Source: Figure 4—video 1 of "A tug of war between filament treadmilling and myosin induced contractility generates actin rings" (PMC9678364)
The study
The authors combine computer simulations of actin filaments and myosin motors with live imaging of Jurkat T cells, and ask how filament turnover (treadmilling) and myosin contractility affect the organisation of actin networks.

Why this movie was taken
It is the live-cell test of disturbing actin turnover. Jurkat T cells expressing F-tractin-EGFP (an indirect reporter of F-actin, shown in grey) spread on glass coated with stimulatory anti-CD3 antibody and are imaged by TIRF, which shows the cell's contact with the glass. Four panels, left to right: 0.1% DMSO (vehicle control), 250 nM, 500 nM and 1 µM latrunculin A (LatA), a drug that sequesters G-actin and lowers polymerisation. Drug or vehicle is added about 5 min after seeding; labels appear in the panels. Each panel has its own clock (apparently min:s), with 0 the first frame after addition; the panels start at different times (-02:14, -04:33, -04:24, -04:25) and all end at 05:00. The methods give a 2 s frame interval; the movie's playback spacing is unsure. Scale bar 10 µm.

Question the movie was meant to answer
Does LatA change the amount or arrangement of F-actin at the contact, how soon, and does it depend on dose?

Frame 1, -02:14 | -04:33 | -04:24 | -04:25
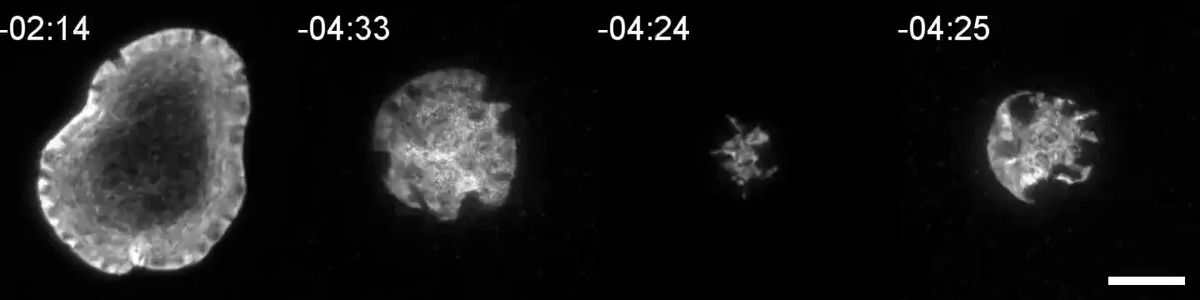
These Jurkat T cells are building the actin network of an immune-synapse-like contact, and none has yet met drug or vehicle. Anti-CD3 on the glass engages the T cell receptor. From other work, this signalling drives Arp2/3-dependent branched actin assembly at the edge, which flows inward; formins at the edge also make linear filaments that myosin II organises into concentric arcs farther in (PMC5560663). Disassembly returns G-actin for new growth. Latrunculin A will sequester that G-actin, testing how far the network depends on continued polymerisation while myosin can still pull.

F-tractin, reporting F-actin near the glass, shows the four cells at different stages. The vehicle cell, filmed later relative to addition, is already spread to roughly 30 µm, with a dense peripheral actin band, a scalloped edge and an actin-poor centre: the mature ring. The cell destined for 250 nM is a smaller disc with a notched margin and actin still across its middle. The future 500 nM cell has only just touched down, its patchy contact under 10 µm wide with finger-like projections, probably filopodia or ruffle tips. The future 1 µM cell is spreading unevenly, with a broad lamella on one side and gaps and protrusions elsewhere. These differences precede treatment, so each cell must serve as its own baseline.

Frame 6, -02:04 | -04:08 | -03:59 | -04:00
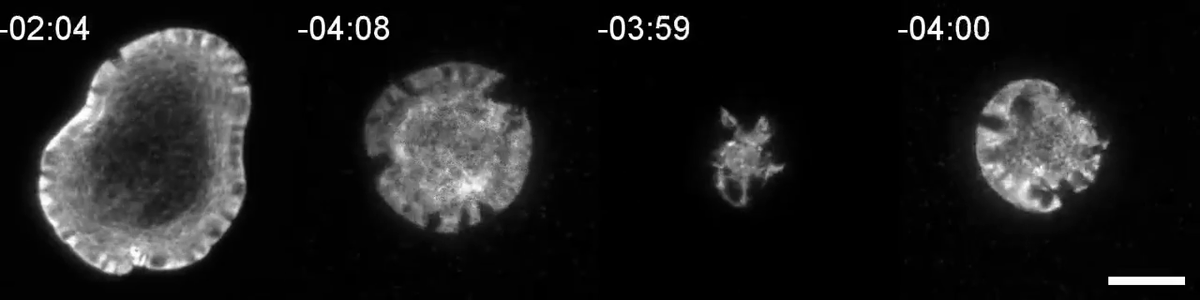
The three cells assigned to latrunculin are still spreading on anti-CD3, with no drug present: assembly at their edges is outpacing retraction and inward flow. In about 25 s the 250 nM and 1 µM cells each widen by roughly 3 µm, or about 0.06 µm/s per edge. The 1 µM cell's smooth front advances while a thin F-actin-rich arm curls around the gap beside it; F-actin fills much of that bay and the ragged opposite edge rounds up. Other gaps open at its front, so adhesion is patchy; because TIRF sees only the contact, a gap may be membrane lifted off the glass rather than lost actin. The 250 nM cell lays down a dimmer, notched lamella around its mottled interior.

The 500 nM cell is the smallest but grows fastest for its size: its outlined contact nearly doubles, from about 40 to 80 µm², by sending out projections and a looped rim, probably a ruffle edge touching down, around a filling core.

The vehicle cell keeps its ring and outline, but its clock advanced only 10 s. This suggests near balance between assembly and disassembly, though F-actin level alone cannot show turnover.

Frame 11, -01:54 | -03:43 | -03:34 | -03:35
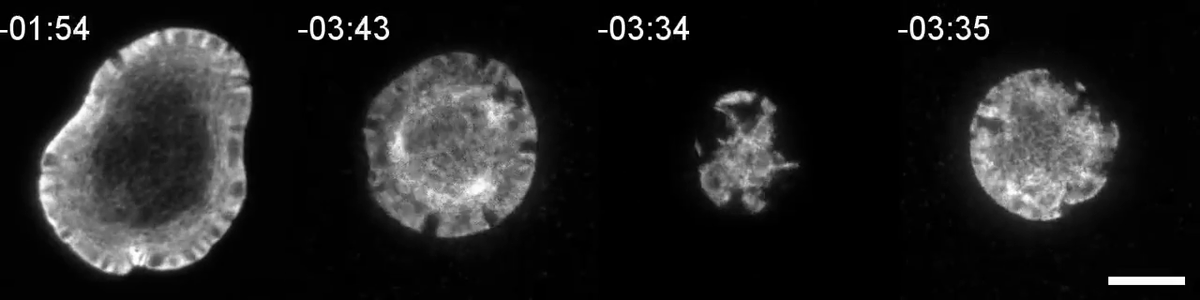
The three cells still awaiting latrunculin keep building their contacts, and the more advanced ones are now rearranging actin inside as well as adding it at the edge. In 25 s the 250 nM cell gains about 1.5-2 µm in diameter, less than before; its deep notches largely fill and an F-actin-rich band now surrounds a dimmer middle. This looks like an early step toward the vehicle cell's ring, probably through central disassembly and inward flow, though flow itself cannot be followed here.

The 1 µM cell widens by about 2 µm. F-actin fills the rounded gap behind its front and the lower bay, while the middle becomes a dimmer, fine mesh; one slot persists at the margin.

The 500 nM cell now expands clearly, to roughly 13 by 16 µm: an arched rim bridges two projections and thickens, and other gaps fill, suggesting ruffles landing and new assembly between contacts.

The vehicle cell is essentially unchanged over its 10 s.

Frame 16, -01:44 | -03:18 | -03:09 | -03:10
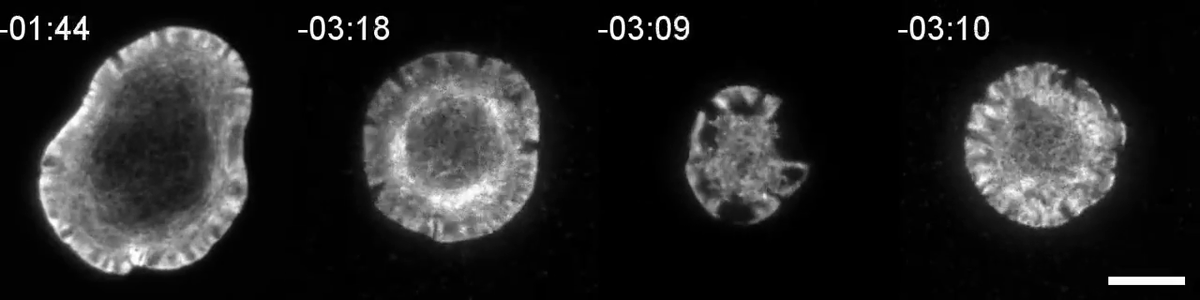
Both of the better-spread cells awaiting latrunculin are now shifting F-actin from their centres to a ring without any drug. The 250 nM cell keeps widening, though more slowly (about 1 µm in 25 s), while its patchy inner bright arcs join into a nearly continuous annulus around a dimming middle. Because the annulus brightens as the centre dims, this is redistribution rather than a uniform signal change. Inward flow and myosin-driven compaction probably feed the annulus while central filaments disassemble, though local assembly could also contribute.

The 1 µM cell follows a step behind: it widens by about 2 µm, fills its lower cleft, and clears its middle to a fine mesh as its margin brightens between radial dark slots.

The 500 nM cell spreads fastest, to about 16 by 18 µm. Thin F-actin-rich rims appear along one flank and bridge the bay below, and the side projection becomes a loop, enclosing gaps probably not yet pressed to the glass.

The vehicle cell holds its ring.

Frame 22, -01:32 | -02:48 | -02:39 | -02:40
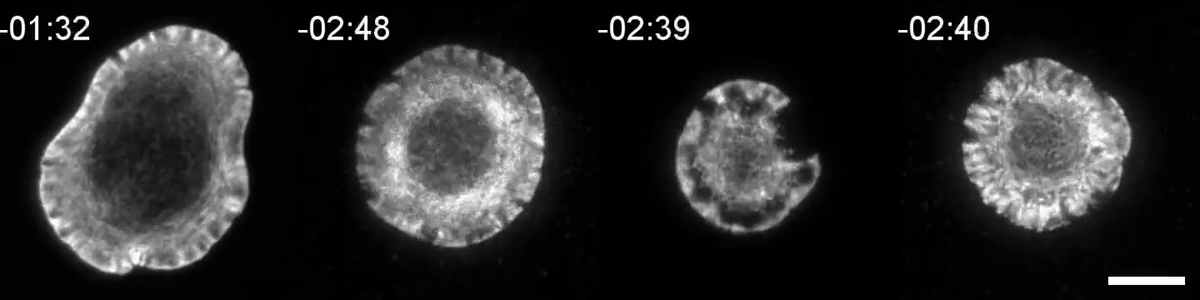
The cell awaiting 500 nM latrunculin is joining most of its separate contact patches along the edge. It widens by about 2-3 µm in 30 s, the fastest of the four. The cleft below its side loop closes first, making the lower edge continuous, while F-actin fills the flank gap; the slit through its upper cap closes later. This suggests newly landed membrane is joined by actin assembly behind it. The rim is still incomplete: an open bay, a gap between the cap and the flank rim, and several dark pockets remain, where membrane is probably still off the glass.

The 250 nM cell gains roughly 1-2 µm in diameter. Its annulus becomes broader and more even around a clearer centre, so spreading and central clearing proceed together.

The 1 µM cell adds about 1 µm; F-actin fills its last marginal slot, and radial streaks now frame a sharper, dimmer centre. Ring formation still needs no drug.

The vehicle cell is unchanged over 12 s.

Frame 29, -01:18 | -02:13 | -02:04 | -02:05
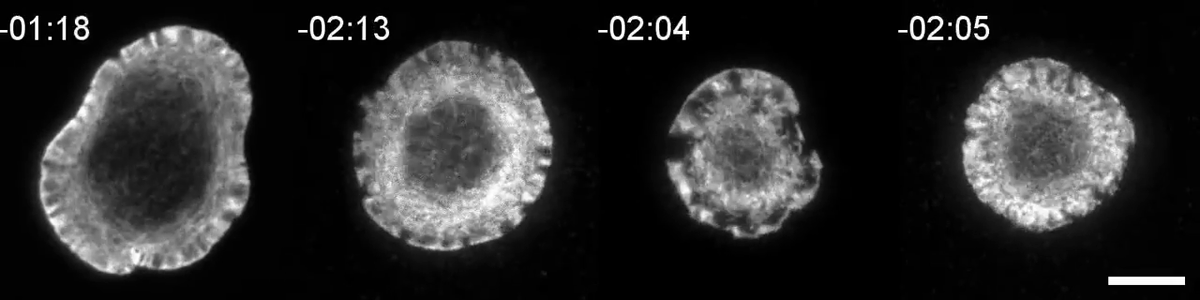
The cell awaiting 500 nM latrunculin is both closing and reopening its edge, so contact building is not a one-way process. In 35 s it gains about 2 µm along its long axis. Thin F-actin-rich fingers enter its open bay, one curls into a loop, and a thin, broken rim then nearly spans the mouth, probably newly landed membrane with pockets still off the glass. F-actin also fills dark pockets between rim and interior, and an annulus emerges around a dimming centre. On the opposite flank, however, the previously continuous rim breaks into a notch as the gap between that flank and the cap closes; local lifting or rim disassembly could explain the break.

The 250 nM cell widens by about 1 µm, its annulus thickening outward. The 1 µM cell barely grows, but its radial streaks shorten into a more even, granular annulus as dark slots fill.

The vehicle cell keeps its ring over 14 s, with faint concentric arcs at its inner border, probably actomyosin arcs.

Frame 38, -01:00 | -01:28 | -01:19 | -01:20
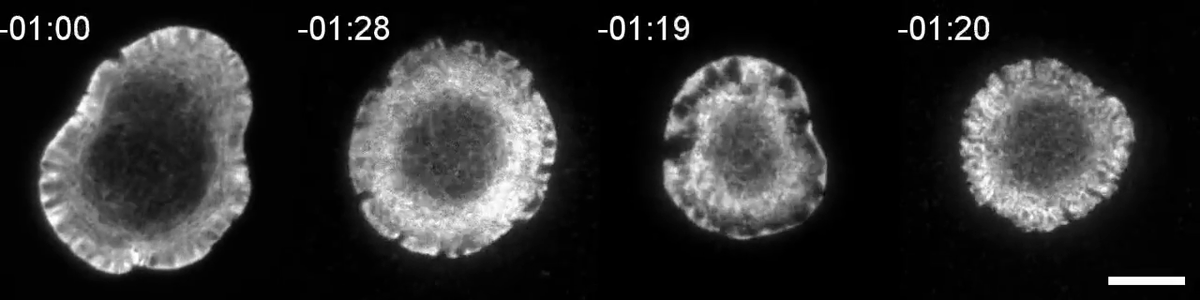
The cell awaiting 500 nM latrunculin is sealing its edge and turning patchy contact into a ring, still without drug. Over 45 s, the F-actin-rich rim first joins across its open bay and then moves outward, while a dim mesh gradually fills the space behind. This order supports the earlier reading that newly landed membrane is joined by later actin assembly. Its annulus becomes nearly continuous around a dimmer centre, and its long axis gains about 1.5-2 µm. Dark pockets between radial F-actin bridges and the flank notch persist, so the contact remains incomplete.

The 250 nM cell widens by roughly 1 µm, its annulus broadening toward an advancing lower edge. The 1 µM cell has stopped spreading; its outline holds while the F-actin-poor centre enlarges slightly and fine radial structure remains in the margin. That plateau gives it a steadier baseline for judging latrunculin than the two growing cells.

The vehicle cell keeps its ring over 18 s.

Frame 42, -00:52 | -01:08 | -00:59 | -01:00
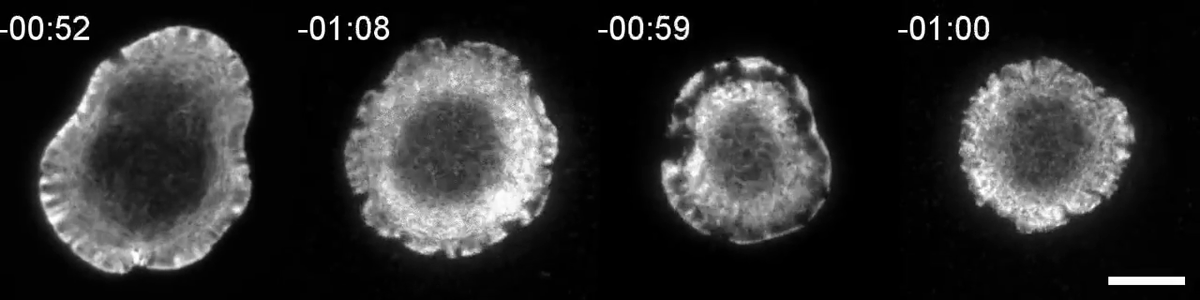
The cell awaiting 500 nM latrunculin is separating its edge from its inner actin ring, with no drug yet present. Over 20 s the radial F-actin bridge beneath its upper cap thins and breaks, and neighbouring dark pockets join into an arc between a thin, interrupted rim and the annulus. The outer edge there barely moves, so the gap opens mainly by loss of bridge signal, while the annulus compacts into a brighter band around a centre with fine curved filaments or bundles. Inward flow or myosin-driven contraction probably draws actin into the annulus faster than the edge replaces it, but membrane lifting off the glass could also darken the gap. Links between rim and ring are therefore reversible even while this contact is still growing, and the flank notch persists.

The 250 nM cell widens by under 1 µm, with a dimmer, scalloped lamella outside its dense annulus. The 1 µM cell keeps its plateau, and the vehicle cell is unchanged over 8 s.

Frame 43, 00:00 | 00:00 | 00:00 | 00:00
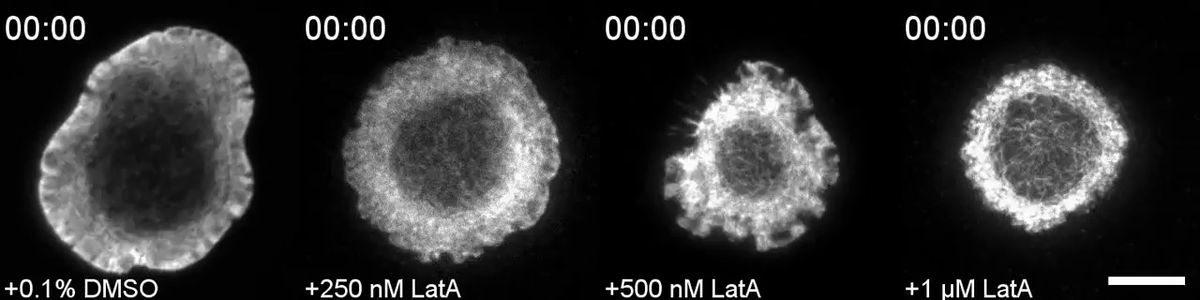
The latrunculin cells are probably already losing edge assembly, since protrusive structure fades at all three doses by the first post-addition frame. This follows a gap of about a minute that includes addition, so onset cannot be timed.

The 1 µM cell, which had plateaued, shrinks by roughly 1-1.5 µm. Its radial margin streaks give way to a narrower, brighter granular annulus, and the centre widens, showing curved filaments or bundles. Sequestered G-actin would starve the branched edge while myosin compacts existing filaments; the bundles may be newly formed or simply exposed as finer mesh disassembles.

The 500 nM cell loses its thin rim. Its upper flank pulls back to the brightened annulus, leaving fine strands that are probably retraction fibres, while elsewhere the edge breaks into lobes. The 250 nM cell keeps its size, but its scalloped lamella merges into an even, granular annulus.

The vehicle cell keeps its outline and ring, yet its radial streaks also soften, so addition or a focus shift may contribute. Dose ranking is tentative because the 500 nM edge was already unstable.

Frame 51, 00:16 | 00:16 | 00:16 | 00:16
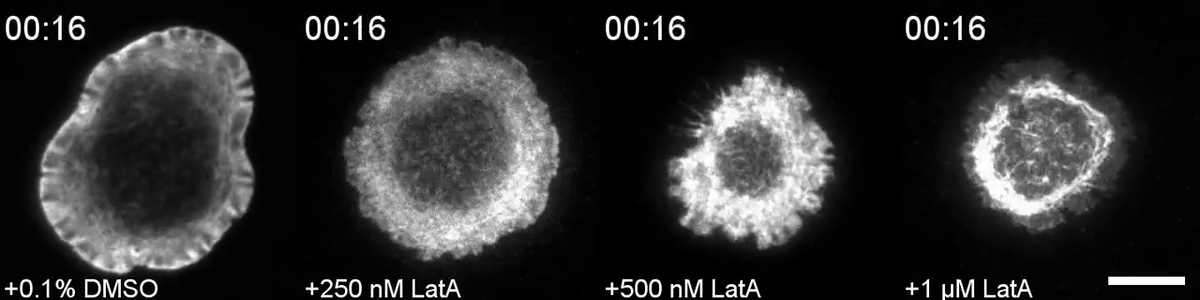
At 1 µM latrunculin, the actin ring is coming away from the cell edge while the cell stays spread. Within about 16 s the ring's outer diameter falls from roughly 20.5 to 17 µm, leaving a dim, lobed halo over about the old footprint, probably adherent membrane and cytoplasm holding unbound or sparsely bound reporter. Its inner border moves little, so the band narrows mainly from outside. With G-actin sequestered, the branched edge probably disassembles without replacement while myosin pulls remaining filaments together: one side thins into cable-like strands, the opposite side stays thick, and central filaments, many lying radially, gather into bright clumps. The cell's total F-tractin signal falls by about a seventh, so some filament loss probably accompanies the compaction. Between the thick and thin sides, a gap opens in the ring beside a small dark pocket.

The 500 nM cell's uneven lobes draw in slightly while its annulus grows brighter and denser, so F-actin is still being concentrated there rather than lost; no halo appears. The 250 nM cell barely changes. The vehicle cell's radial edge streaks sharpen again, so their softening was transient, probably from addition or focus. The 1 µM response now stands out, though with one cell per dose.

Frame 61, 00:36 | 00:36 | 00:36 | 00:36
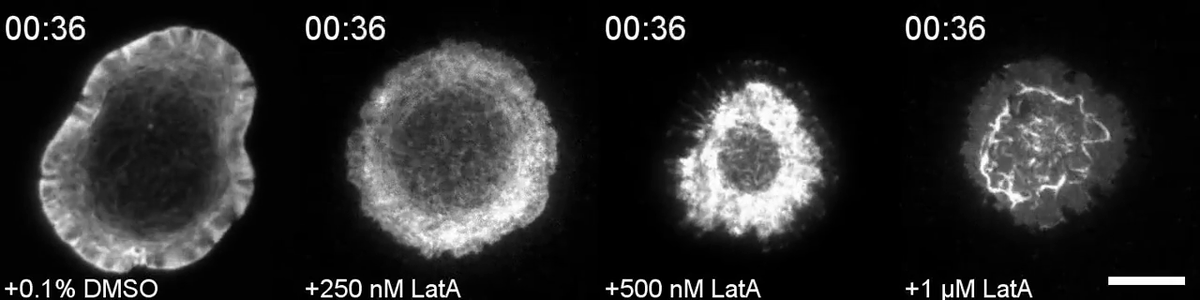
At 1 µM latrunculin the actin ring collapses into thin cables and breaks within about 20 s. The thick side thins fastest, leaving a fairly smooth, taut-looking cable by about 00:26, already open at the gap beside the dark pocket. By 00:30 it also opens on roughly the opposite side, and the remaining cables become kinked, one stretch folding inward around a pointed outward loop. Myosin is probably pulling filaments that remain anchored at a few adhesions, though slackening after the breaks could also bend them. Total F-tractin falls by about a quarter and the central clumps hardly brighten, which favours net filament loss alongside contraction. The halo stays close to its footprint, so the membrane remains spread; the dark pocket is dimmer than the halo, so it is probably a spot where the cell has lifted off the glass or an organelle excludes reporter.

The 500 nM annulus now contracts: its outer diameter falls from about 20 to 18 µm and it becomes still brighter, leaving puncta and fine strands outside. Myosin probably gathers a network that is losing its edge but is still connected. The 250 nM cell draws in by under 0.5 µm, and its granular annulus develops concentric arcs, probably as bundled filaments outlast branched mesh. The vehicle cell holds its ring, supporting a drug effect.

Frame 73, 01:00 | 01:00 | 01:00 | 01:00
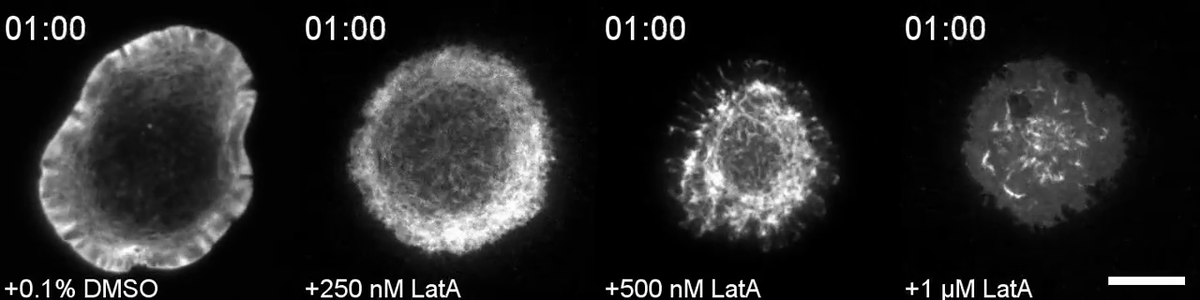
At 500 nM latrunculin, the compacted annulus now opens into a network of cables, about 30 s after the 1 µM cell did. Over 24 s its total F-actin signal falls by about a quarter, while its outer diameter shrinks only about 1 µm more, to 17 µm. A pocket opens beneath the upper cap, the left flank splits from the inner border, and thin arcs emerge along that border, some branching into the centre. The lower and right sides stay densest. Contraction is thus giving way to thinning: net loss of branched mesh probably exposes longer-lived bundles, while myosin may gather some filaments into cables.

At 1 µM the remaining loop breaks progressively into short, isolated pieces that fade, while central clumps persist and the halo stays spread around a now sharp-edged dark pocket. Without a connected network, myosin can no longer transmit tension around the ring.

The 250 nM cell draws in by under 1 µm but keeps its annulus, and the vehicle cell keeps its ring. The order fits dose dependence, though with one cell each.

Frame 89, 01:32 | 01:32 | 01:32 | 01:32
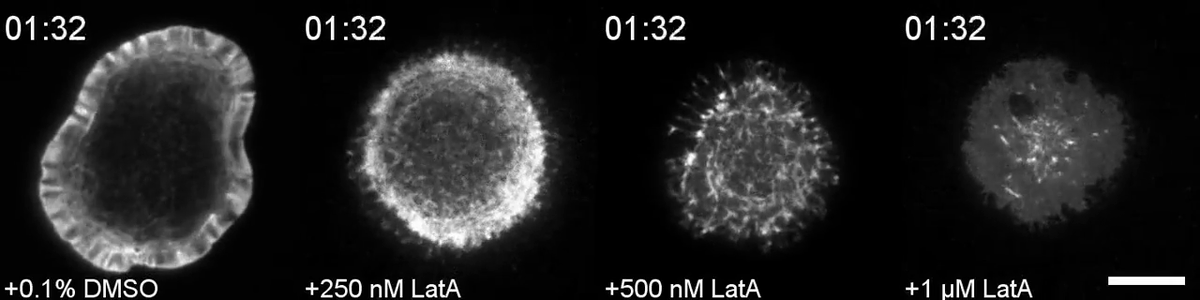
At 500 nM latrunculin, the actin annulus disassembles largely in place. Over 32 s its signal falls by a further 30%: the dense lower and right sides thin first into an open mesh, then the arcs along the inner border weaken and break until only a faint outline of the ring remains. F-actin does not pile up in the centre, so net filament loss explains this stage better than contraction. Bright puncta on the left flank and the outer strands last longer, probably actin at adhesions and retraction fibres.

The 250 nM cell now compacts: its annulus narrows from about 26 to 24 µm across from the outside, leaving puncta behind, while concentric arcs sharpen inside. The band stays about as bright while the cell's total signal falls by about a tenth, so gathering of filaments and net loss probably run together. Myosin probably pulls in a network that partial G-actin sequestration has weakened at the edge but left connected.

At 1 µM most peripheral fragments vanish, while central clumps and the spread halo remain. The vehicle cell keeps its ring but is not static: radial streaks strengthen, its inner border clears outward so the actin-poor centre enlarges, and its waist indents slightly.

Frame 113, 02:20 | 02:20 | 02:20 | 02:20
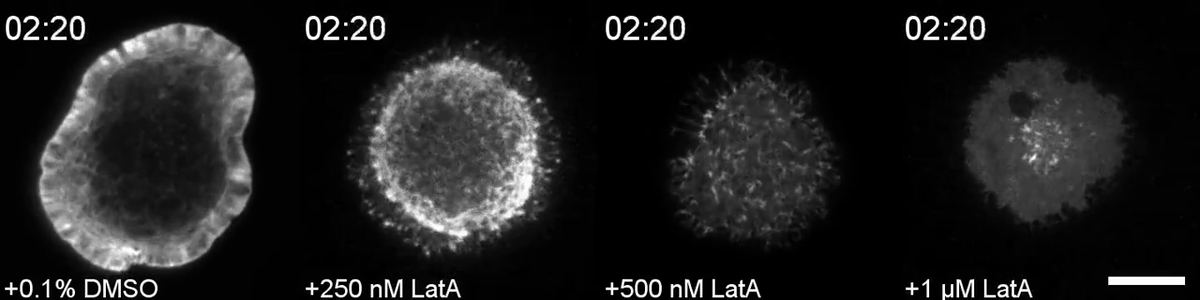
At 250 nM latrunculin, the actin ring keeps contracting away from an edge that stays attached. Over 48 s its outer diameter falls from about 24 to 22 µm and its brightest part also shifts inward, leaving F-actin-rich puncta and short strands near the old footprint, probably adhesion remnants and retraction fibres. The ring also coarsens: its concentric arcs give way to a clumpy band with small gaps, dense on the right and lower sides. Enough filaments probably remain connected for myosin to pull inward while edge assembly fails. The total signal drops by about a seventh, so filament loss accompanies the contraction.

At 500 nM the ring disappears, its last left-flank arc shortening to a remnant amid scattered short fragments. The flank puncta fade too, while outer strands last longer. The footprint barely changes, again favouring disassembly in place.

At 1 µM nearly all the remaining peripheral fragments vanish and the central clumps shrink into a tighter, dimmer cluster. The vehicle cell keeps its ring, but its streaks soften and its band broadens inward slightly, perhaps from ruffling or focus drift.

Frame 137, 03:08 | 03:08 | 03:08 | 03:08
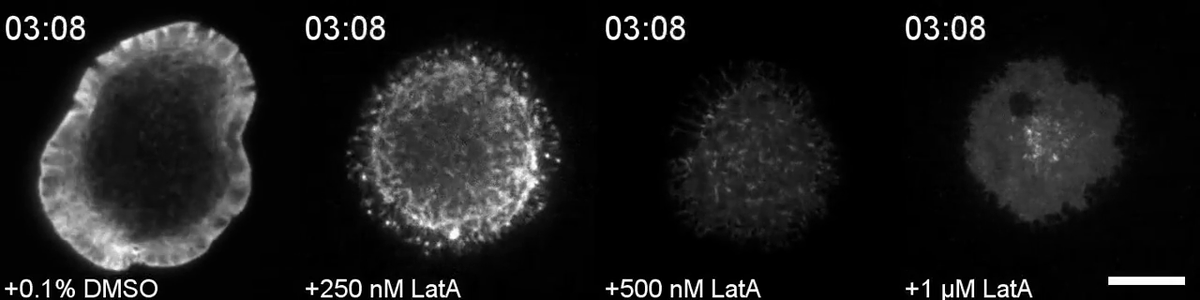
At 250 nM latrunculin, the actin ring stops contracting and begins to come apart in place. Over 48 s its outer border stops at about 22 µm across and then slackens out to 23 µm, while its F-actin thins from a clumpy band into an open mesh and its peak signal falls by about a fifth. The upper and left sides fragment most, and the right and lower sides last longest, with a thin cable tracing the right border. The centre gains no F-actin to match the loss, so net disassembly now dominates. The inward pull has ended, probably because the thinning network no longer transmits myosin tension around the ring, or because the remaining adhesions hold it. Peripheral puncta persist at the old footprint.

This resembles the 500 nM cell's path more than a minute later, but much of the band is still present, so the frames do not yet show whether this dose only delays ring loss. At 500 nM the scattered fragments and outer strands dim further, and at 1 µM the central clumps dwindle; both cells stay spread. The vehicle cell keeps a bright, streaked ring, which argues against bleaching as the main cause.

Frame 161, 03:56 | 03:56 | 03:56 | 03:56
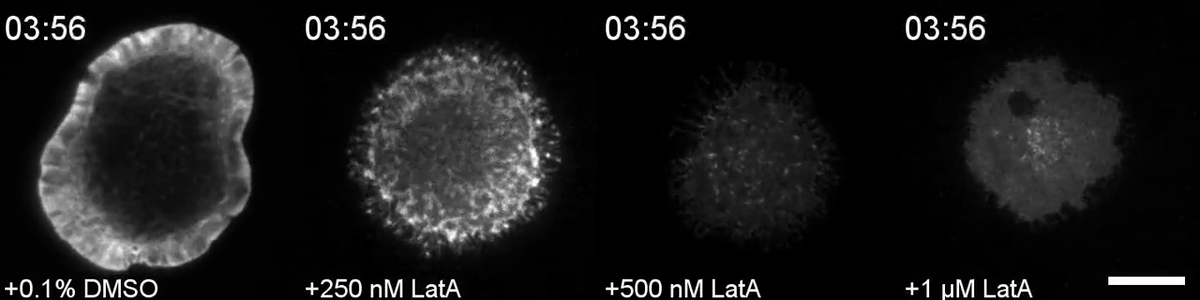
At 250 nM latrunculin, the actin ring loses part of its last long cable but survives as a coarse band of clumps. The lower stretch of the cable along the right border thins and breaks up by about 03:45, while a shorter stretch farther up stays bright; short, partly radial strands nearby shorten into clumps. Total F-actin signal falls by only about 4%, much more slowly than before, and the outer border slackens slightly, to under 24 µm across. The network is probably severing locally, with too few long connections for myosin to close the ring, while some remaining G-actin may still support assembly.

At 500 nM the remaining fragments fade slowly. At 1 µM the central clumps fade faster, losing about a third of their signal above the halo. Both cells stay spread.

The vehicle cell keeps its ring, and its radial streaks sharpen again. Thin filaments or bundles appear inside its upper inner border, some lying farther toward the centre by 03:56. They are probably arcs shed from the ring and carried inward as the edge rebuilds, though individual filaments cannot be followed with confidence.

